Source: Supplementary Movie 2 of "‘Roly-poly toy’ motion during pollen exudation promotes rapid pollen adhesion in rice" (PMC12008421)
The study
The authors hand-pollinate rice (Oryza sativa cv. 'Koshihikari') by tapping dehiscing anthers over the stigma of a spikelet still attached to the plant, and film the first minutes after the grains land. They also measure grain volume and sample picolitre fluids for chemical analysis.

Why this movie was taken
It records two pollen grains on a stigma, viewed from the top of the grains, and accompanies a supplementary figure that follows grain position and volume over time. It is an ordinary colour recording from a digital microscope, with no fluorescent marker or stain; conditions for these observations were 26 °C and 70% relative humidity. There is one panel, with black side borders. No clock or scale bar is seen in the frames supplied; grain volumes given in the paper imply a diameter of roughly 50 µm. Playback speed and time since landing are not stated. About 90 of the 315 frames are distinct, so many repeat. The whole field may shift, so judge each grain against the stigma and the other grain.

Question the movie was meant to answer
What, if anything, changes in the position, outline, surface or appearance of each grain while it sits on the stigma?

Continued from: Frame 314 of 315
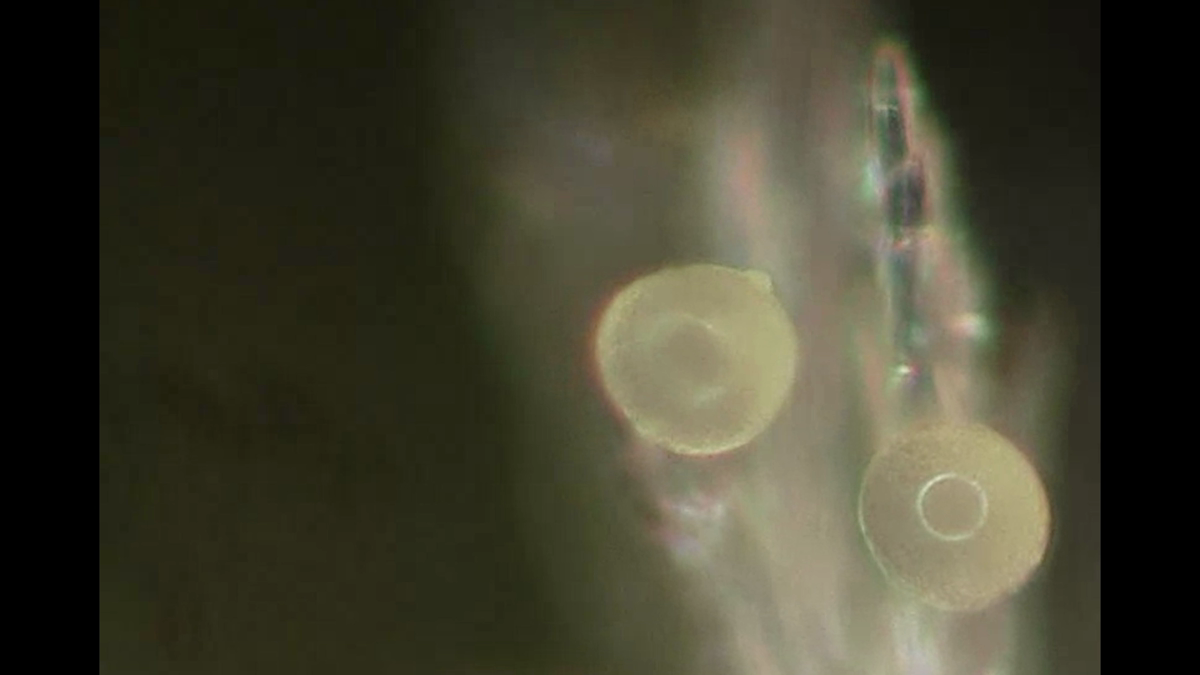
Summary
Captured rice pollen is known to take up water from the receptive cells of the dry stigma through a small contact, and it dries quickly in air. The authors' companion movie adds an opposite flow: grains exude fluid shortly after capture, then rock. Here two plump grains stayed attached throughout, and only one moved appreciably on its support. No clock is shown, so times are frame numbers; the matching supplementary figure is labelled from 23 to 33 s, so the whole movie probably spans about 10 s.

From frame 1 to 193 the flattened grain leaned away from the stigma branch, by about 3 µm if it is 50 µm across. Its reflected ring faded, and a granular, creased patch sharpened on its outer side. Just after frame 193 it swung back toward the branch and stigma tip, about 4 µm within a dozen frames, and the patch disappeared. It then crept about 2 µm further, slowing down, while a blunt knob grew on its edge, and it held that position to frame 314. The other grain kept its place to within about 1 µm, with slight local flattening of its outline. Neither showed a tube.

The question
The movie answers this partly. Position and orientation clearly change in one grain: frames 1, 81 and 173 show the slow lean, and frames 193, 205 and 241 show the reversal, about 6 µm in all, carrying it past its start. One reversal supports "roly-poly" motion, but not repeated rocking. Its surface also changes: the reflection fades before the swing and returns unevenly by frame 314, against an almost unchanged neighbour.

Volume is not resolved. The moving grain ends roughly 2% narrower, which would be about 5 to 7% of a sphere's volume and fits fluid loss, but most of the change comes during the turn, which could explain it. The neighbour's apparent 1% is no larger than distortion of the stigma's own image. The cause is hidden at the contact.

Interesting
1. The knob appears just after the swing, grows at a fixed place on the outline and then persists (frames 201 to 314). In the companion movie matching knobs are labelled exudation and swell into droplets, so exuded fluid is the leading explanation here; the rim or lid of the germination pore, perhaps lifted, is the main alternative. My confidence is moderate. Longer side-view filming, with fluid sampled from the knob, would test it.

2. The grain leans slowly, jumps back, and settles with slowing creep. Strain may build at the contact and release as adhesion gives way or exuded fluid wets the gap. I am confident of the uneven pace, unsure of the cause; a draught is unlikely because the neighbour and branch stayed still. Timed filming of many grains, including dead grains and inert beads, would separate living from passive causes.

3. The patch vanishes on the outer side as the knob appears on the branch side, although the grain moves toward the branch. Simple rolling would carry branch-side wall under the grain, so the knob is easier to explain as something newly raised, whether fluid or a lifted lid, than as an old feature rolled into view. My confidence is low. Surface markers tracked in three dimensions would distinguish these.

